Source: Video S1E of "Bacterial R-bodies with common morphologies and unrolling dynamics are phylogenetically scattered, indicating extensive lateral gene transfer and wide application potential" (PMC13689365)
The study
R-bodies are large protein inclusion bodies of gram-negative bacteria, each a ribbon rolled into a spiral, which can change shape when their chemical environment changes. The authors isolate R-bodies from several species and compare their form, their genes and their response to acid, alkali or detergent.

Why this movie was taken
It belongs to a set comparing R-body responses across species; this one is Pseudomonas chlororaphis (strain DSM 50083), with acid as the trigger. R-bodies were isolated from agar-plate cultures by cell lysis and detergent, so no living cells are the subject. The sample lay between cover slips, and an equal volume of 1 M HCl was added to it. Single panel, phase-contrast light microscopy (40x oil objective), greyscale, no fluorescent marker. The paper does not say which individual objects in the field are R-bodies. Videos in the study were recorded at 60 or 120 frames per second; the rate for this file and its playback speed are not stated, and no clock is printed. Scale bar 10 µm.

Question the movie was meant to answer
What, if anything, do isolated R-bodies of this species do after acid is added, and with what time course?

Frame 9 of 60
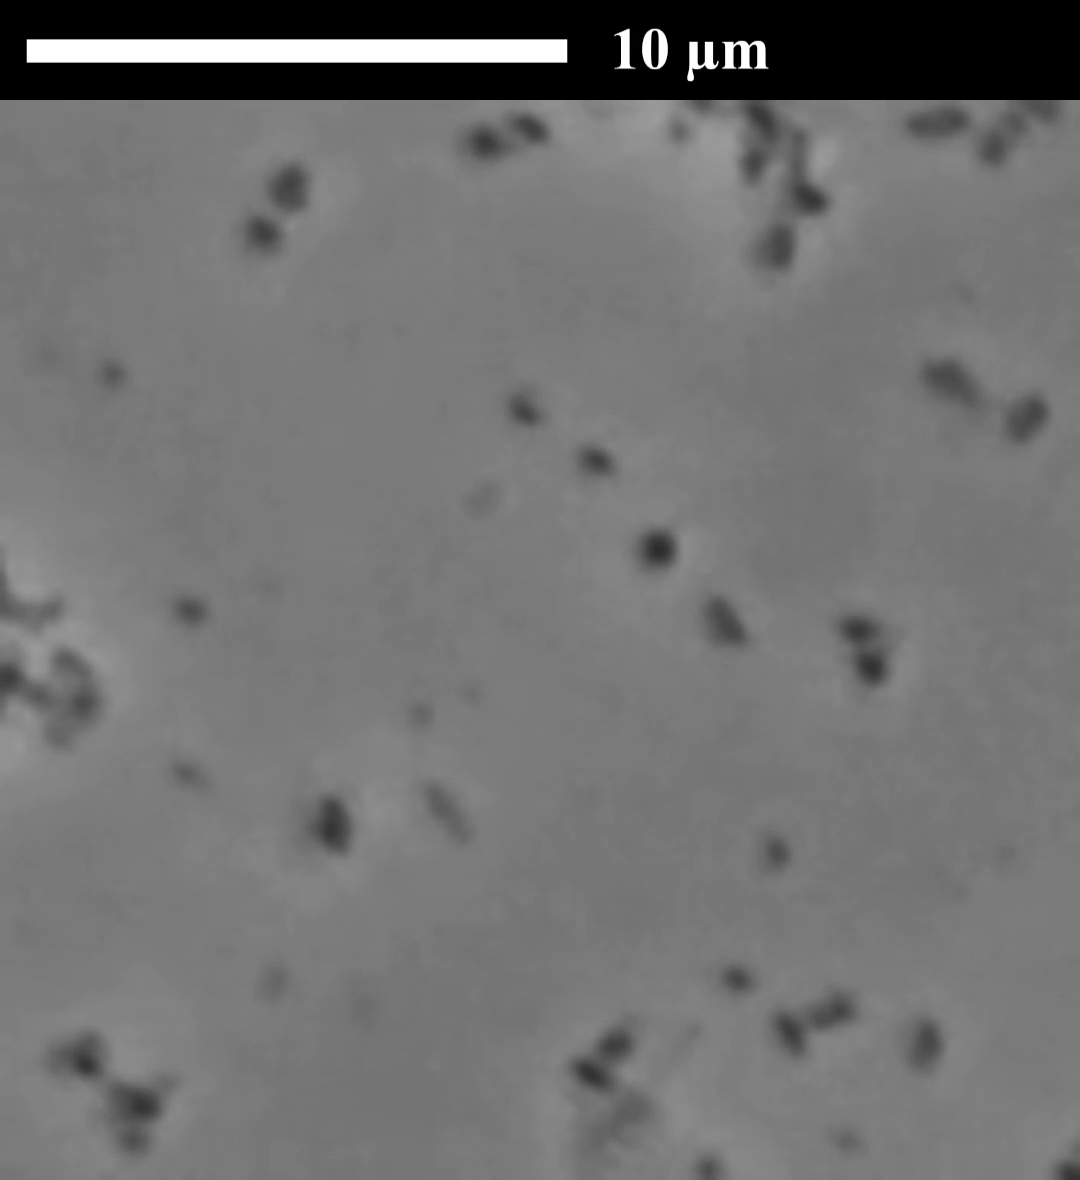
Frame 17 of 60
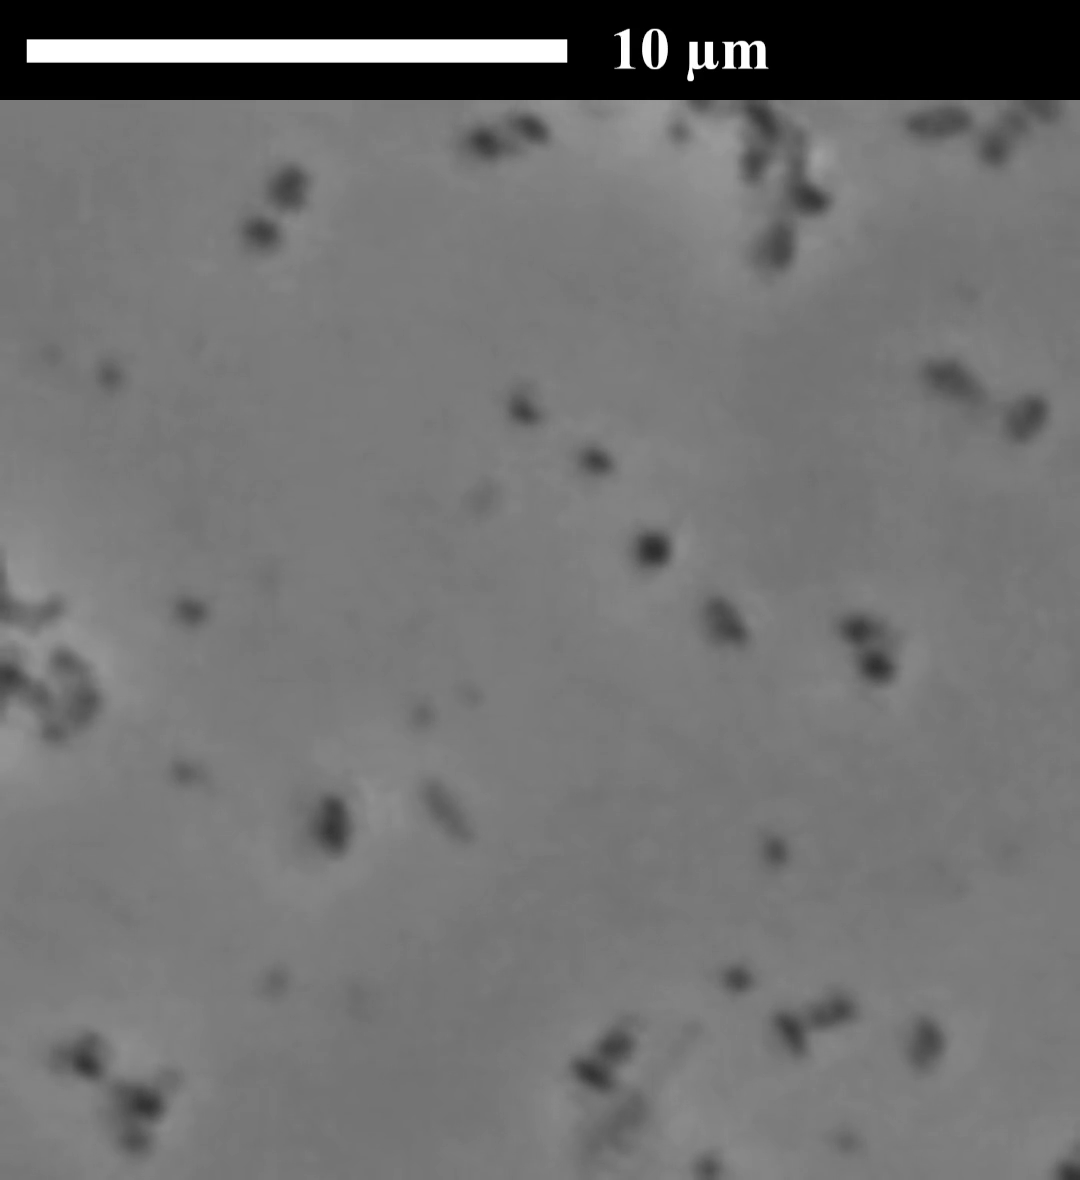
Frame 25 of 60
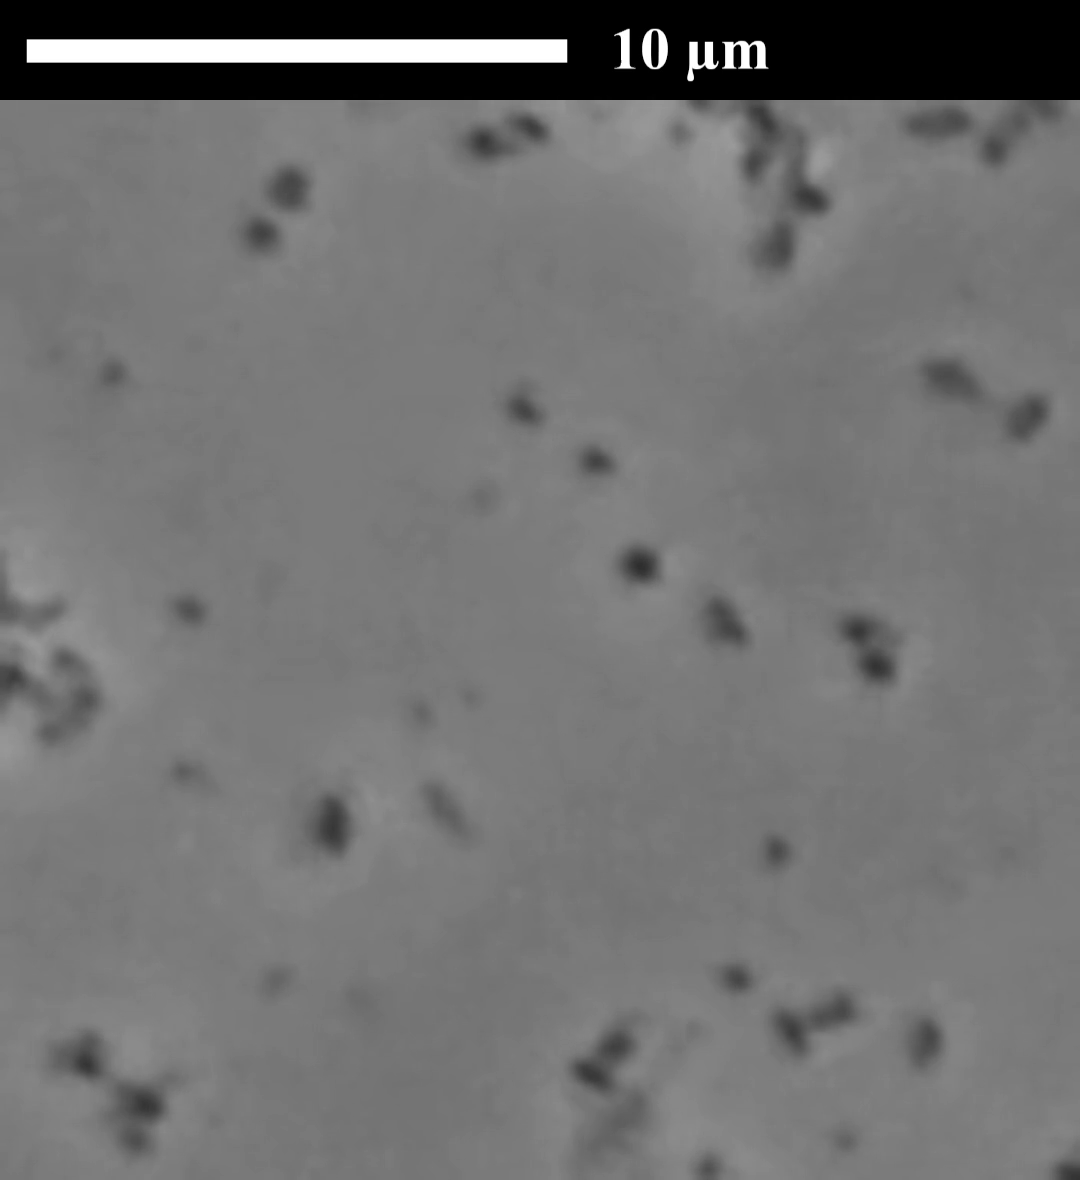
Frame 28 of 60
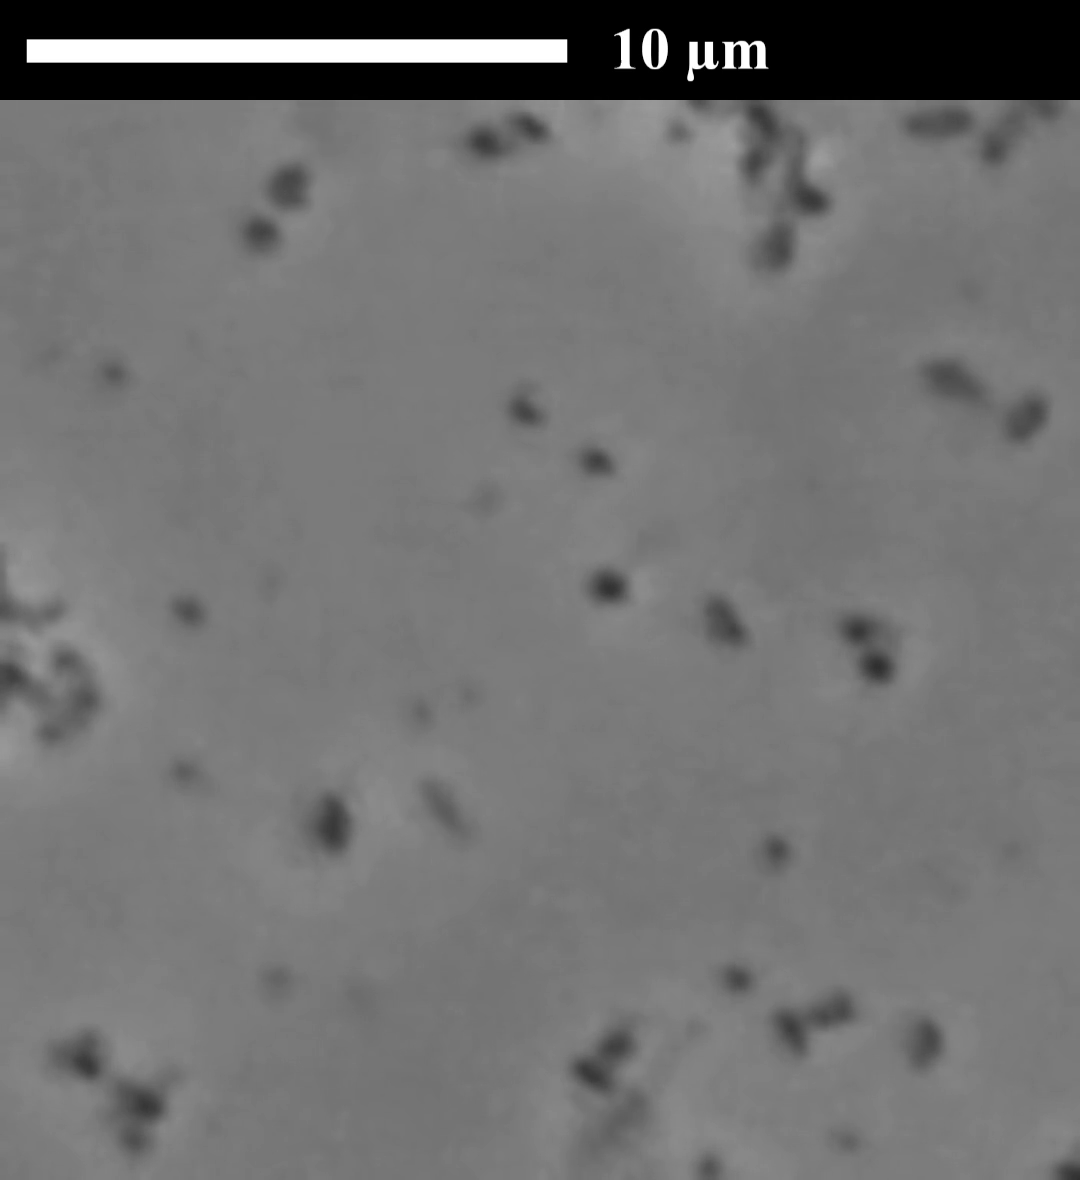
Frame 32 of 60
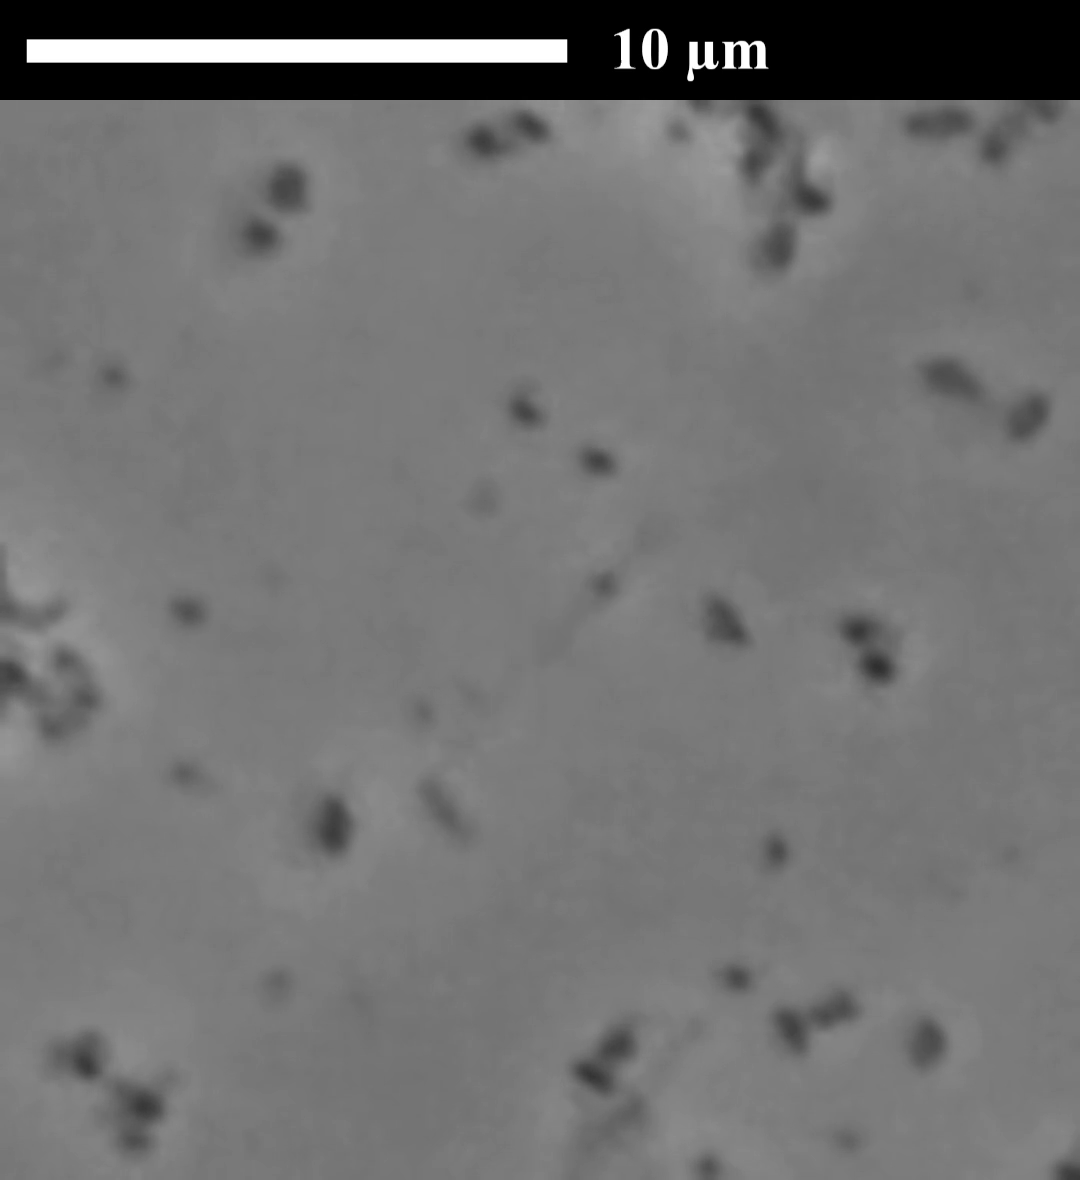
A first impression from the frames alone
Both bodies that fired first made a small, persistent step roughly toward the side on which their tube later grew. Frames: the lower pair member shifts about 0.1 µm around frames 10-12, roughly toward its later extension side, stays there, and becomes a tube at frames 40-41. The row body first steps at frame 17 along the line of its later tube, which is complete at frame 33. No comparably clear single body that stayed compact makes such a lasting step. The notes treat the second firing as having no precursor, but this shift could be one. Inference: a first turn of the coil may slip many frames before full release, so a small displacement might predict which body fires and in which direction. Against this, there are only two cases, the second shift is close to measurement error and only roughly aligned, and loosely attached bodies may simply be freer both to move and to extend.

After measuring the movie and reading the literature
Small shifts before R-bodies unroll, no general predictor
In this recording both bacterial protein coils that shot out into tubes had moved slightly first, one of them because it was already unrolling in stages, but coils in other recordings fired with no such step, so the shift is not a general forecast of firing.

R-bodies are protein ribbons rolled into a coil; in acid the coil shoots out into a tube. The first reader saw that both bodies that fired in this Pseudomonas chlororaphis movie moved slightly beforehand, and suggested a slip that forecasts firing and its direction.

First, what could not be tested: there is no acid-free control and no second movie of this species. What could be tested, whether other movies show the same forecast, came out against it.

The movements are real, in 2 of 2 firing bodies. The lower pair member steps 0.10 µm between frames 9 and 11, well above its scatter of 0.2-0.6 px, and stays there until it fires at 40-41. Its outline turns too. The step lies about 16 degrees from the first tube direction, which later swings by about 20 degrees. The row body moves 0.08 µm at 17-18, about 30 degrees off the tube axis, then in stages to 1.15 µm by 28-31. None of 20 tracked non-firing bodies steps as far; the largest is 0.069 µm. Parts of one cluster do rearrange without firing.

For the row body the later stages are unrolling under way. By 28-31 the moved core trails a strip nearly as grey as the finished tube, back to its origin, and the tube's end stays there. The dense object is the still-coiled remainder riding on the growing tube, as S1A and S1D show openly. So a slip before full release is supported in this 1 body, but it is the start of the event rather than a separate warning. Its first 0.1 µm has no visible tail and stays uncertain.

For the pair member no tail is seen and darkness barely changes. Rolling against its neighbour, or a small unrolling that stalled for about 0.24 s (120 fps slowed four-fold), both fit. The cause is untested.

As a rule the forecast fails: 0 of 4 testable other movies show a lasting step pointing to the tube. One S1B body fired after no step above 0.013 µm, one S1C body after 0.024 µm; another S1C body wandered 0.3 µm; the S1D body shifted about 50 degrees off its later jump; and an S1D body not seen to fire crept 0.12 µm. These are other species or triggers, so a rule special to this species is weakened, not excluded.

The source describes telescopic unrolling and excluded R-bodies arrested for 0.5 s or more, so pauses were known. Its Fig. 3 could not be viewed. PA14 work shows partly extended forms by SEM. I score it low: a real observation, in one body mostly the ordinary start of unrolling.

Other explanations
1. Noise, drift or compression (under 3% for the pair step; about 5% for the row body's first step alone): drift at most 0.8 px and the pair step is not on a codec refresh.
2. Loosely attached bodies are freer both to move and to extend (about 30% as a contributor). For: two S1C bodies wandered before firing, one by about 10 px (0.3 µm). Against: S1B and S1C-a were very still and fired.
3. A slip that predicts which body fires and where, as a rule (about 8%). For: 2 of 2 firing against 0 of 20 non-firing bodies here, though picked after the fact. Against: S1B's largest step before firing is 0.013 µm and S1C-a's 0.024 µm; S1D's slow shift (-4.4, -1.6 px) is about 50 degrees off the core's later jump (about -55, -165 px, read by eye); an S1D body that was not seen to fire crept about 11 px (0.12 µm) in 400 frames; S1A's early shift was up-left while its core later went down-left.
4. Flow of acid pushing bodies (about 5%): neighbours stay still and the two bodies move in different directions.

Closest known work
PMC13689365 (opened, source; nearest): same objects and trigger, telescopic unrolling, arrested R-bodies mentioned. Left as new: the staged sizes and timing in one Ps. chlororaphis body and a 0.1 µm shift about 0.24 s before the burst in another, one case each.
PMC8322103 (opened): P. aeruginosa PA14 R-bodies, SEM of coiled, partially extended and extended forms; fixed samples, no time course in the passages read.
PMC13430693, PMC3583457, PMC5527310 (not opened, search openings only): reb genes and expression, not motion.
Searches on engineered R-body actuators and stepwise unrolling gave no further paper on unrolling motion; older work cited by the source was not reachable.

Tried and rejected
Single-centroid tracking of the touching pair: the upper tracker jumped to the lower member; replaced by the two-Gaussian fit. S1B non-firing bodies gave apparent steps up to 0.25 µm, which would count against the idea, but they are faint and bright out-of-focus particles drift through, so they are not used. S1A's largest step (0.126 µm at frame 27) comes after its tail is visible, so it is not a precursor. An S1D left-pair member crept about 10 px (0.1 µm) before it was lost near frame 355; its firing direction was not measured. S1F was too faint.

